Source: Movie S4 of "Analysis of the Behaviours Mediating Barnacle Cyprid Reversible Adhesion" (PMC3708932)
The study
The authors use high-speed light microscopy to film live cypris larvae (the settling larval stage) of the barnacle Semibalanus balanoides as they explore surfaces, to learn how their antennules attach temporarily underwater. The third antennular segment bears a soft attachment disc covered in fine cuticular villi, with radial setae and encircled by flaps called the velum.

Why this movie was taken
It examines an antennule attached to clean polystyrene in filtered seawater while force acts in the shear direction (parallel to the surface). The caption says the cyprid applies the force; the main text mentions flow, so its source is not certain. Unstained transmitted light, single panel, inverted microscope, 60x objective; the antennule appears to be seen from below through the surface. Depth of field is very small. Recorded at 500 frames per second; the caption gives about 2 s, but 214 frames at that rate would be about 0.4 s, so frame timing is uncertain. No scale bar or clock.

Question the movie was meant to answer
How do the third segment, the attachment disc and its surrounding structures respond to sideways force?

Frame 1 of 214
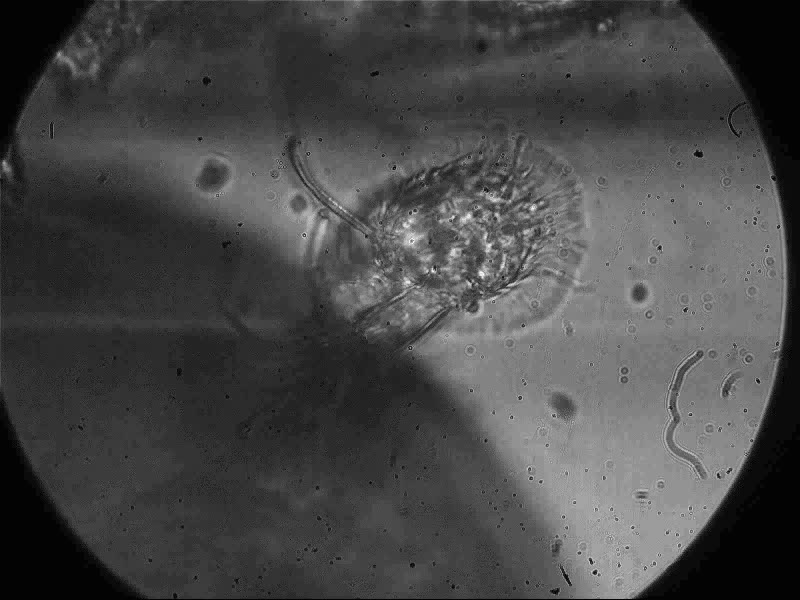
The cyprid is holding onto polystyrene by the tip of one antennule, the paired limb it uses to walk over and inspect a surface before settling. The third segment carries the attachment disc, a soft cuticular pad whose fine villi can conform to the surface; from other work, antennulary glands also supply a proteinaceous secretion to the disc, thought to act with the villi in temporary adhesion (PMC5361150). The hold must resist currents and the larva's own pulling, yet release within a step, probably by peeling. Sideways force tests how load from the limb reaches the disc: whether the segment tilts, the pad stretches or slides, or an edge lifts.

At the start the disc appears to be in contact, because its mottled villous face and rim are sharp in a focal plane that must lie close to the plastic. The thin, pale velum spreads beyond the disc as a smooth skirt, most clearly on the side away from the body. A few longer rim hairs are probably radial setae, which number nine in another barnacle (PMC9254672); the many finer ones may be villi or velum folds. Paired dark struts, probably thickened cuticle of the third segment or of the small fourth segment beside it, run back from the disc toward the out-of-focus limb and body, which cast the broad shadow. The long curved seta beside the disc is probably the third segment's postaxial seta, which sits behind the disc in other cyprids (PMC10267106). The oval outline may already reflect some load, but one frame cannot separate strain from resting shape.

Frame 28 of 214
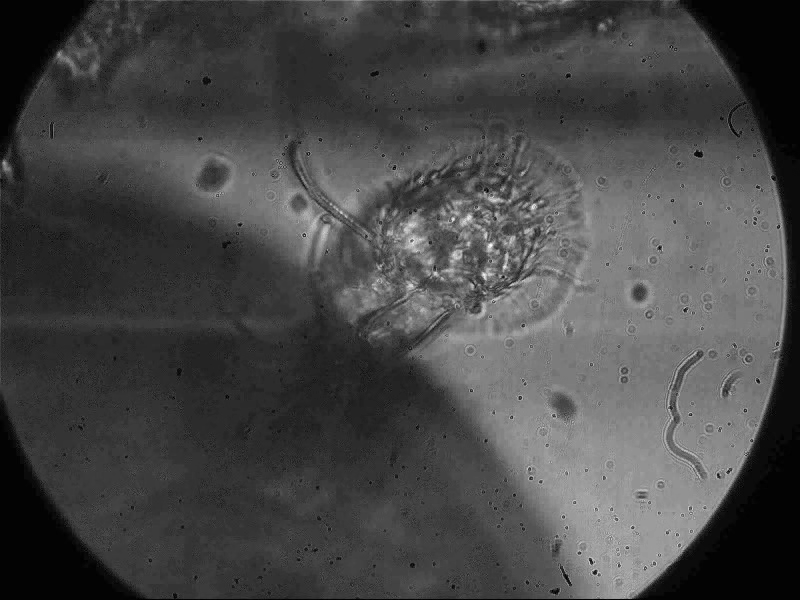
The attachment disc rides out a brief tug without losing its place. From about frame 17 to 24 the disc's bright centre, the base of the long seta and the struts behind them shift together by roughly 2% of the disc's length, away from the long-seta side, then ease about halfway back by frame 28. The distal velum rocks by only about 1%, the opposite way, and largely returns. I see no peeling edge, and the villous face stays in focus.

This give and return suggests an elastic linkage: soft cuticle and the joint behind the third segment absorb a small jerk before it can strain the adhesive contact. The opposite motion of the rim fits a slight rocking of the segment about the contact. The struts and pale tissue behind the disc change their angle and focus a little, as such tilt would produce. The tug runs mostly across the limb, but it cannot tell the larva's own movement from water drag. Fine mottling within the disc changes slightly, perhaps from villi or cuticle flexing, but a tiny focus change would look the same.

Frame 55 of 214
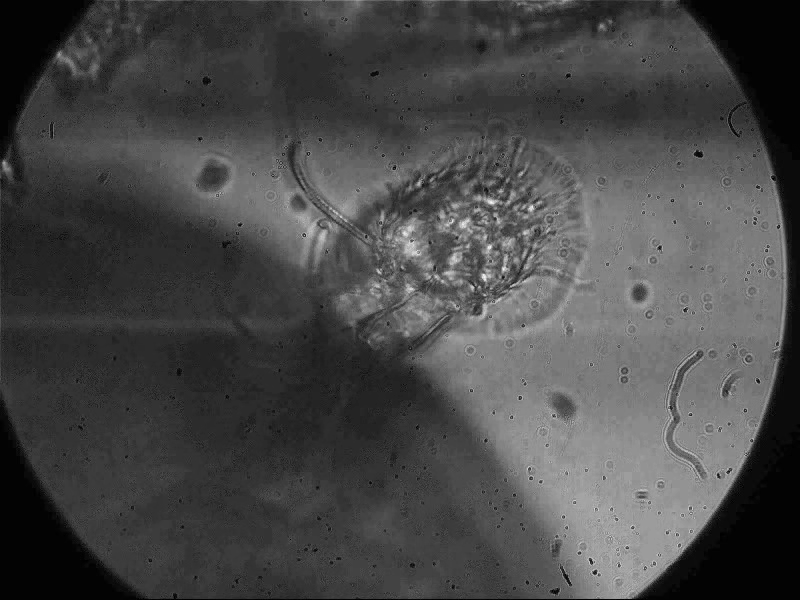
The disc keeps its grip while a slow pull builds on the segment behind it. After the earlier tug finishes relaxing, the base of the long seta, the disc's bright centre and the strut end drift again in the same direction, away from the long-seta side and slightly bodyward, by about 2–3% of the disc's length. The distal velum and most rim hairs stay put, and no edge peels or slides. The struts and the pale, flexible tissue between them keep changing slowly: the strut nearer the long seta sharpens into a clearer fork at its limb end, and fine lines appear in the tissue beside it. This fits gradual tilting or flexing of the third segment, perhaps with folding of soft cuticle at the joint, although a small height change could also bring these lines into focus.

The villous face also changes its mottling while its outline barely moves. Villi or the cuticle above them may be shearing slightly over a fixed contact, but the optics cannot separate this from tilt. The drift is smooth, suggesting gentle yielding, with no sign yet of release.

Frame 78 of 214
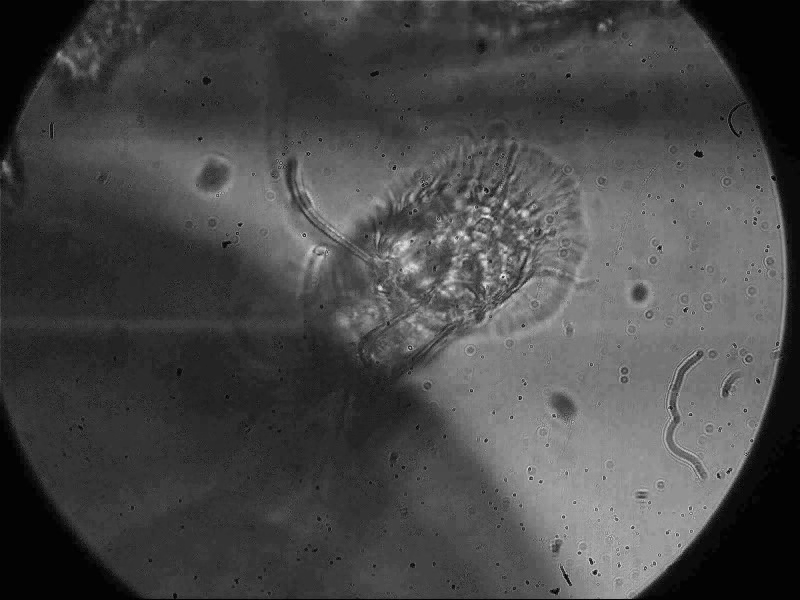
The antennule is now visibly under shear: the third segment is drawn obliquely, partly back along the limb toward the body and partly across it, away from the long-seta side, while the far side of the attachment disc holds. The long seta's base, the small hooked structure beside it, the struts and the disc's bright centre move together by about 7% of the disc's length. The distal velum and the seta crossing its edge stay almost fixed. This differential movement gives a clear load direction.

The strain now seems to reach the disc. Its dark mottled centre pulls away from the distal velum, exposing longer, straighter radial lines, while the struts extend farther behind. The soft cuticle is probably stretching or shearing over an anchored contact, delaying peeling at the edge. Tilt could contribute, since the distal rim hairs also fade in contrast. The body's shadow begins to retreat on the flank opposite the long seta. I see no slip or release, and the motion cannot tell the larva's pull from drag on its body.

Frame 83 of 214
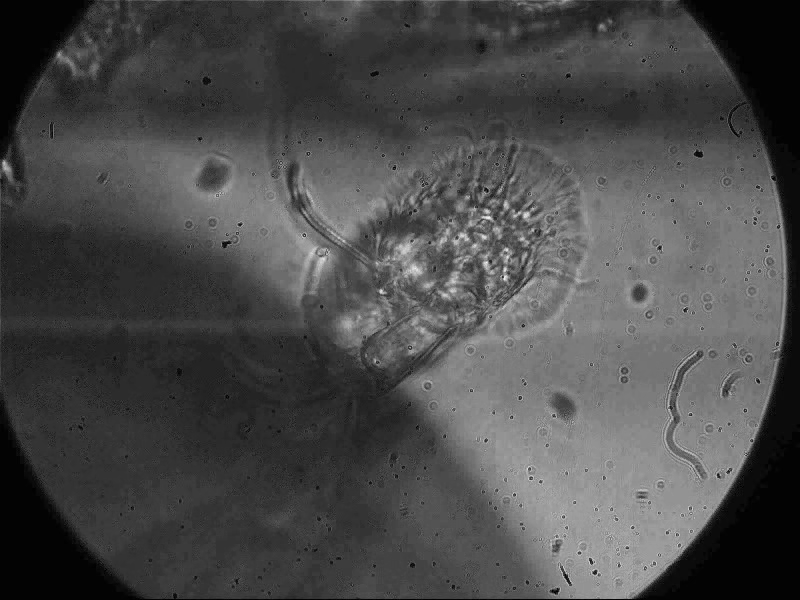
The third segment now moves more across the limb than along it, and it is probably changing its tilt, while the attachment disc keeps its grip. The two struts sharpen progressively and join more clearly into a closed, rounded frame around pale tissue, and the curved cuticular wall below the small hooked structure gains a crisp outline. These structures drift on by only about 1–2% of the disc's length, mostly away from the long-seta side, so the earlier drawing-back along the limb has eased. Their sharpening suggests that the proximal end of the segment is swinging into the plane of the disc, probably down toward the plastic. If so, the limb is lying flatter, which would keep the force closer to shear and reduce the lift that starts peeling.

The distal velum and the seta crossing it stay in place, so the contact has not slipped. Radial lines stay drawn out between the disc's centre and that edge, and the mottling in the villous face rearranges, consistent with soft cuticle still under strain, though tilt alone could also alter that pattern.

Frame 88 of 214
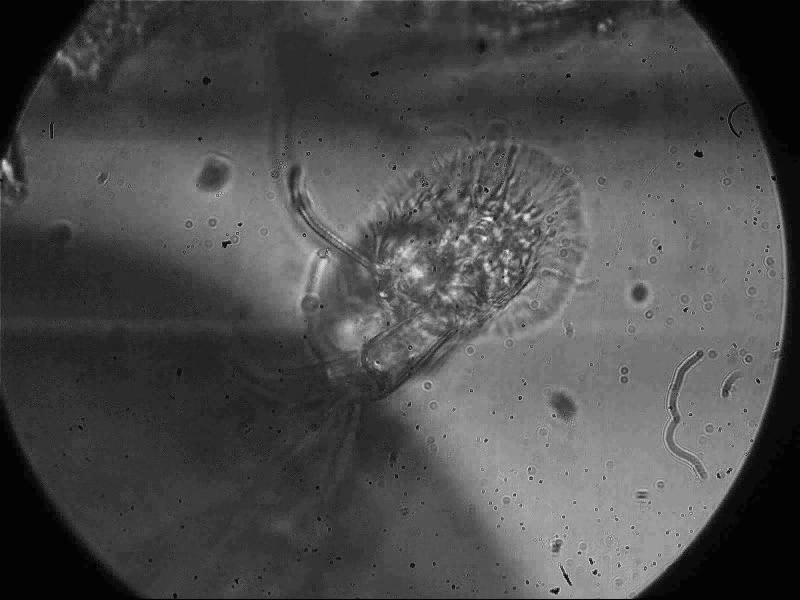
The third segment keeps swinging into the disc's plane while the attachment disc stays anchored, which strengthens the tilt reading. Structures at the proximal end sharpen in order: first the curved side wall, where the small hooked structure now resolves as a short rod ending in a rounded base, then a small pale, block-like piece beside the closed end of the struts. Fine lines also emerge, fanning from this end toward the body. The block and some of these lines may be the small fourth segment and its sensory setae, but folds or parts of the second segment could look similar.

The body's shadow keeps retreating while the struts shift only slightly. The joint behind the third segment is therefore probably opening, letting the limb extend and line up with the load. The distal velum and its crossing seta hold, so I see no slip or peeling. The disc shows little added stretch, although its mottling still shifts.

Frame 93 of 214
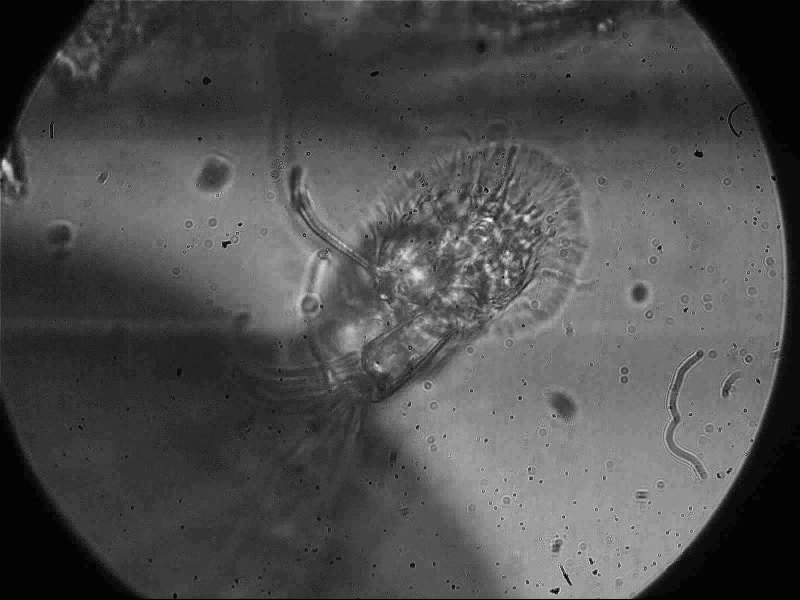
The third segment continues to tilt about an anchored attachment disc, bringing the limb's tip structures into the disc's focal plane. The small block beside the closed end of the struts gains crisp edges, and several long curved lines running from it toward the body resolve as a bundle of setae. This strengthens the earlier guess that it is the fourth segment, which in cyprids is small, attached to the side of the third and carries sensory setae. The bundle sharpens almost in place, without an obvious sweep, so the segment is probably being carried by the tilt, not actively flicked.

The rounded base of the small rod-like structure also sharpens, and the body's shadow retreats farther, yet the struts barely move along the plastic. The limb is therefore probably still yielding through rotation at the joint. The distal velum and its crossing seta hold, with no clear added stretch, slip or peeling. The force's source remains unresolved.

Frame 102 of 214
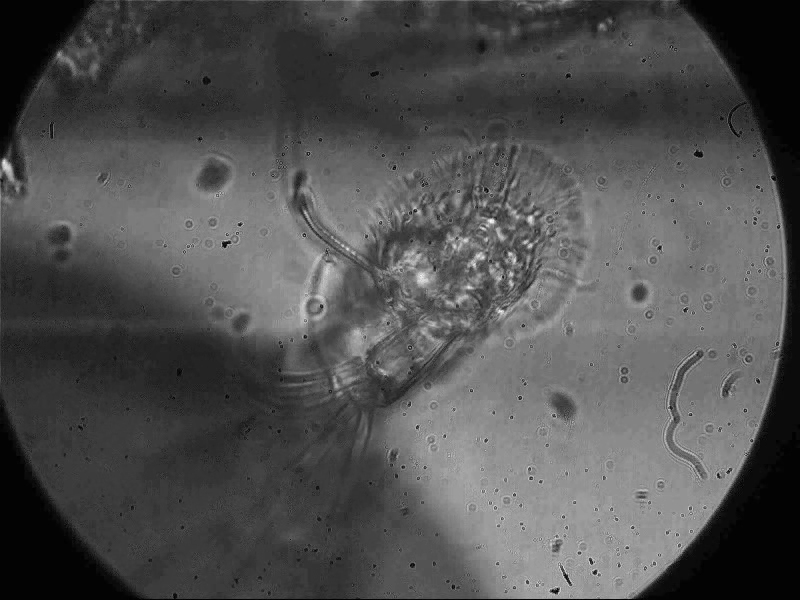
The third segment keeps tilting while the attachment disc holds, and its small movement now runs almost wholly across the limb's axis, away from the long-seta side. The long seta's base, the rounded base of the rod and the closed end of the struts creep together in this direction by about 2–3% of the disc's length, so the segment is probably twisting or rolling slightly as well as flattening. The load therefore no longer lies along the limb, whether it comes from the larva's pull or the water.

The disc's bright centre shifts the same way while the distal velum and its crossing seta stay put, and radial lines along the flank near the long seta look longer and clearer. This fits soft cuticle shearing over a fixed contact, though roll could also reveal those lines. Setae at the proximal end now resolve into two groups with different directions, supporting the fourth-segment reading, since cyprids carry terminal and subterminal setae there (PMC9254672). In the same study's film of a rotating antennule, that segment is a tube with dark walls and a cross-band beneath its setae, so the struts could be its walls. The setae sharpen without a flick, and I see no slip or peeling.

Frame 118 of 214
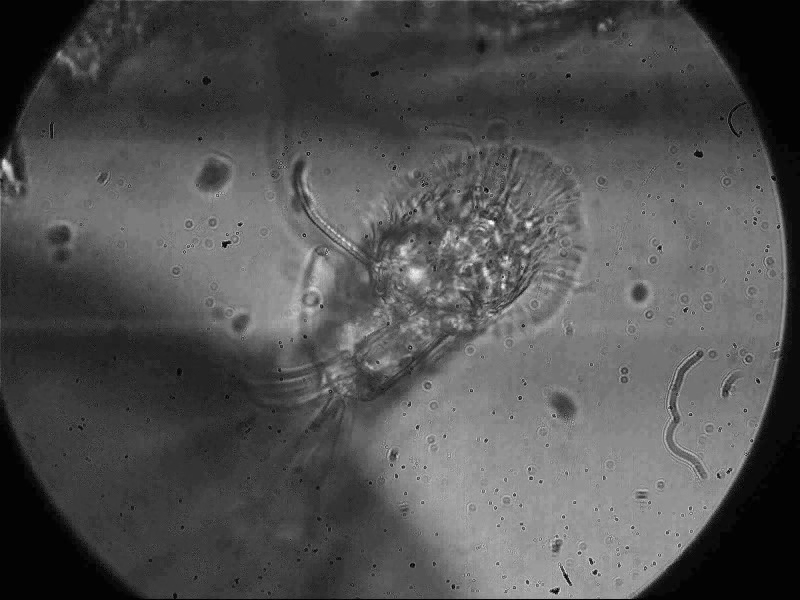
The third segment reverses its sideways motion and swings back toward the long-seta side while the attachment disc holds. At first it creeps slightly along the limb toward the body; around frame 109 a quick small jerk gives some of that back; then, from about frame 113, its rear end swings across the limb and a little bodyward. The closed end of the struts and the fourth segment move farthest, about 5% of the disc's length; the disc's bright centre and the long seta's base follow by less. The body's shadow dips and recovers with the jerk, then retreats a little more, so the load probably came through the limb, although drag on the body would look alike.

The distal velum creeps only about 1–2% bodyward, with no visible peeling edge. This graded displacement fits stretch or shear of soft cuticle over an anchored contact, with roll of the segment contributing, since the rounded base of the rod also softens and shifts sideways. The lower group of fourth-segment setae swings bodyward more than the struts, perhaps trailing passively, though active movement of that segment is possible.

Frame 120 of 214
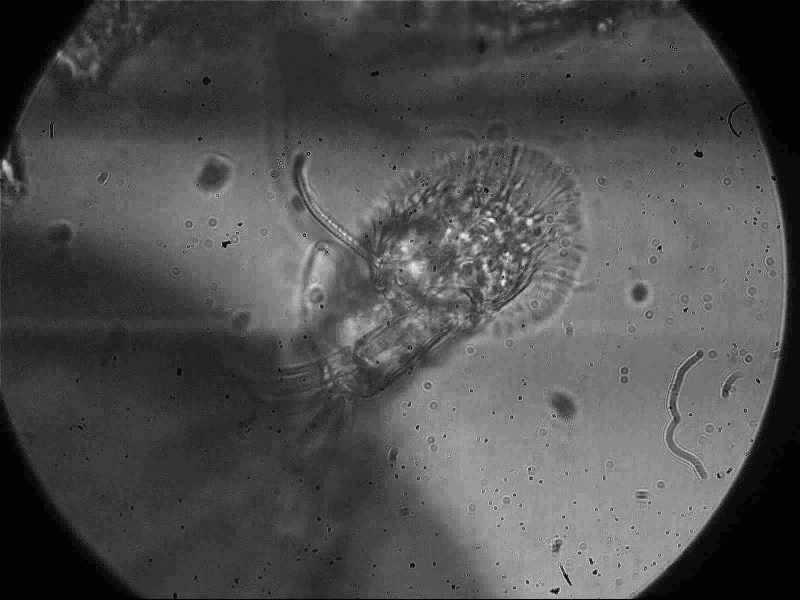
The bodyward part of the pull on the antennule eases, and the third segment gives back a little of its displacement while the attachment disc holds. The closed end of the struts, the fourth segment and the rounded base of the rod shift slightly toward the disc and on toward the long-seta side. The body's shadow, which had been retreating, now spreads back around the limb. This is a small rebound added to the sideways swing already under way, probably elastic recoil of stretched cuticle or joint tissue as the body moves, although a roll driven by the limb could look similar.

The lower group of fourth-segment setae shifts and blurs quickly, while the upper group fades mainly toward its tips. Swinging out of the focal plane fits better than the segment being lost from view, but passive trailing and active flexing remain possible. The villous face gains spotty contrast, perhaps as the pad's strain or tilt changes. The distal velum stays in place, with no visible slip or peeling.

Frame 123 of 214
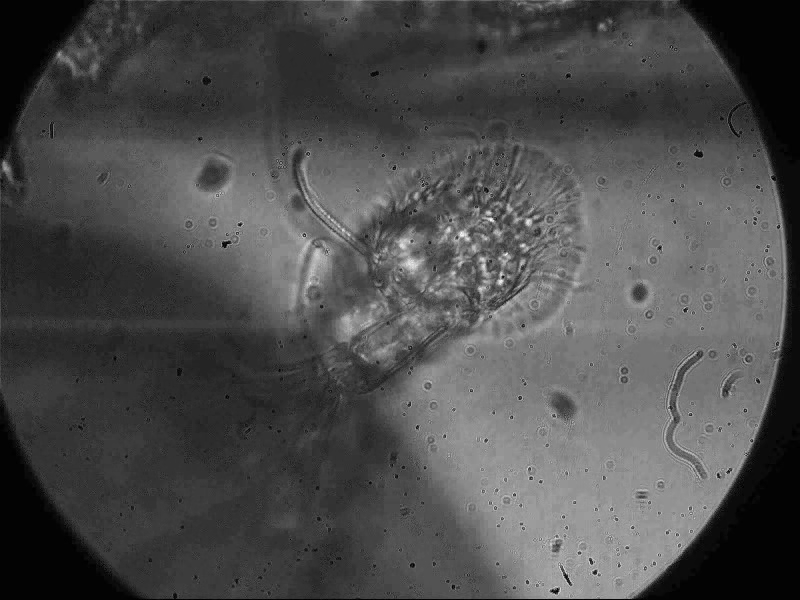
The larva's body is moving back over its antennule, and the third segment's rear end keeps swinging sideways toward the long-seta side while the attachment disc stays anchored. The fourth segment and the closed end of the struts shift farthest, the rod's base and the long seta less, and the distal velum stays in place. The motion runs almost wholly across the limb, so simple elastic recoil along the earlier pull explains it less well than a sideways swing or roll.

The struts and the fourth-segment setae lose sharpness together, suggesting that the segment's rear end is starting to lift out of the disc's plane, partly reversing its flattening; the body's deepening shadow also lowers their contrast. Radial lines lengthen along the disc flank opposite the long seta, probably because soft cuticle is shearing there over a fixed contact. I see no slip or peeling, and neither active repositioning nor water drag can be excluded.

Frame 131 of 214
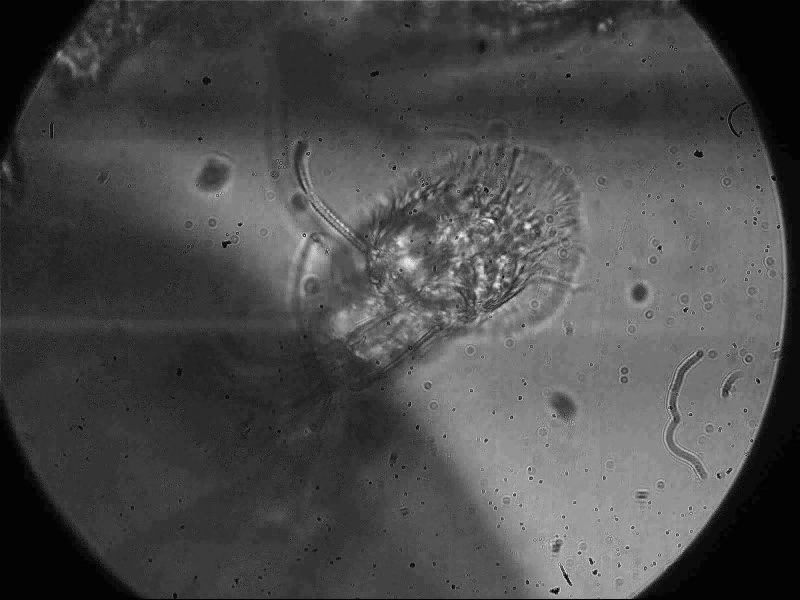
The body keeps moving over the antennule, and the third segment continues to lift and swing while the attachment disc stays anchored. The fourth segment and its setae fade progressively, and the closed end of the struts loses its outline. The body's advancing shadow explains part of this, but the simultaneous blurring fits the segment's rear end rising out of the disc's plane, as the previous interval suggested.

The rod's base and the strut end still move toward the long-seta side, by about 2–3% of the disc's length, but at less than half the previous rate, so the sideways swing is running down. The rod's base moves about twice as far as the disc's bright centre, as expected if the segment also rolls. The long seta swings slightly away from the body and looks straighter near its tip. The villous face rearranges its mottling, perhaps as strain redistributes through the soft pad, although tilt would look similar. The distal velum and its crossing seta hold their places. Lifting at the rear should favour peeling there, yet I see no edge detach. Whether the larva or the water moves the body remains unclear.

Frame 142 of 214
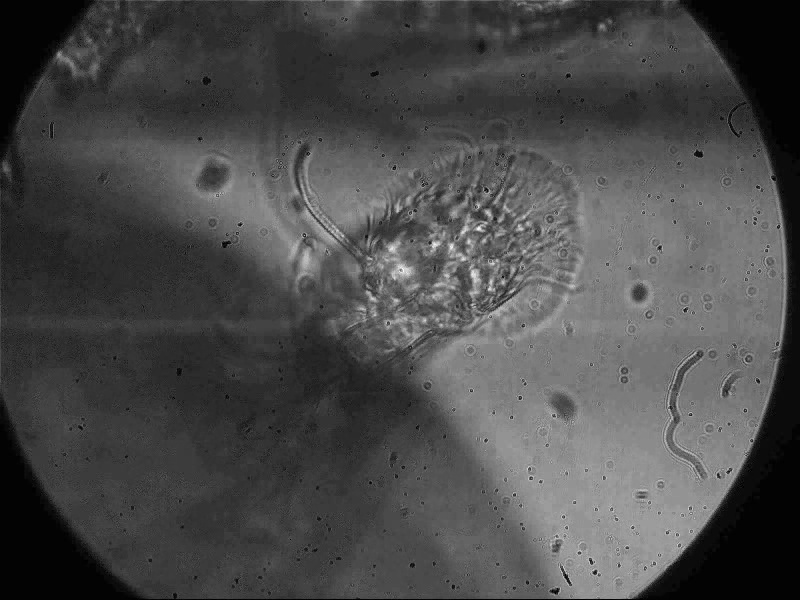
A new pull straight along the limb toward the body begins, and the soft pad deforms while the attachment disc's far edge stays nearly fixed. The base of the long seta and the disc's bright centre move bodyward by about 4% of the disc's length, the first largely axial pull of the movie, while the distal velum and its crossing seta follow by only about 1%. Radial lines on the distal side lengthen, and rim hairs beside the long seta stand out more separately. Cuticle is probably shearing or stretching over the contact, although tilt could contribute.

The third segment also keeps lifting at its rear. The closed end of the struts and the fourth segment dissolve into blur under the body's advancing shadow, leaving only shorter lengths of strut visible near the disc. This continues the reversal of the earlier flattening, though shading hides part of the change. The long seta bows more strongly, reversing its recent straightening, perhaps through bending or rolling with the segment. The change is smooth, with no visible peeling, so the pad seems to tolerate a tilted load as well as a flat pull.

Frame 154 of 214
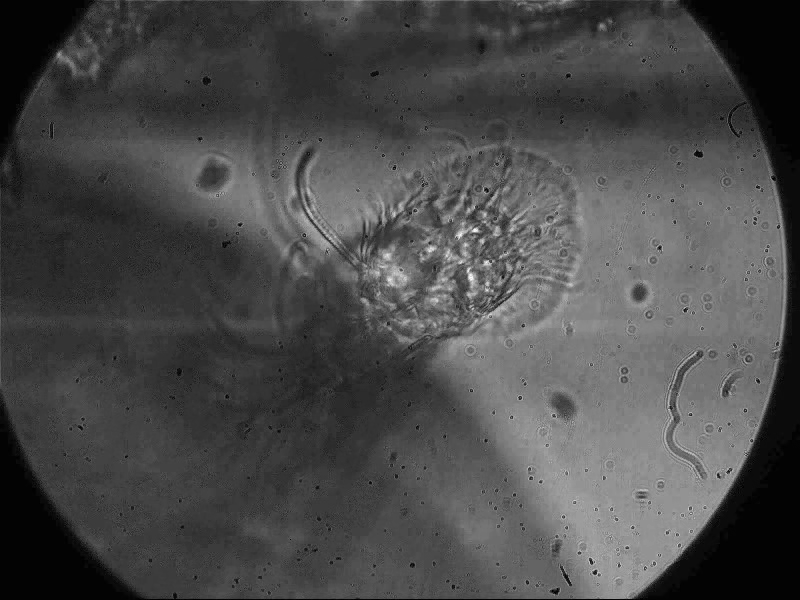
The bodyward pull continues as the third segment keeps rising behind the attachment disc, and the disc now stands out as a separate, anchored pad. The strut nearer the long seta fades out, its partner shrinks to a short dark piece at the disc's edge, and the rod's base dissolves into blurred curved outlines. The body's shadow advances only a little, so shading alone does not easily explain this loss. The villous mottling meanwhile stays sharp right to the disc's rear edge, which now shows as a rounded margin. Soft cuticle between segment and pad is probably flexing like a hinge, so that the tilt does not pry up the rear edge.

The disc's bright centre and the long seta's base move another 3% of the disc's length bodyward, while the distal velum creeps by less than 1%. Since the pull began, the centre has therefore moved several times farther than the edge. Distal radial lines lengthen, and rim hairs beside the long seta separate more clearly. This fits continued shear or stretch of the pad, with tilt contributing. I see no peeling; the velum's slight creep could be strain at the edge or a very small slip.

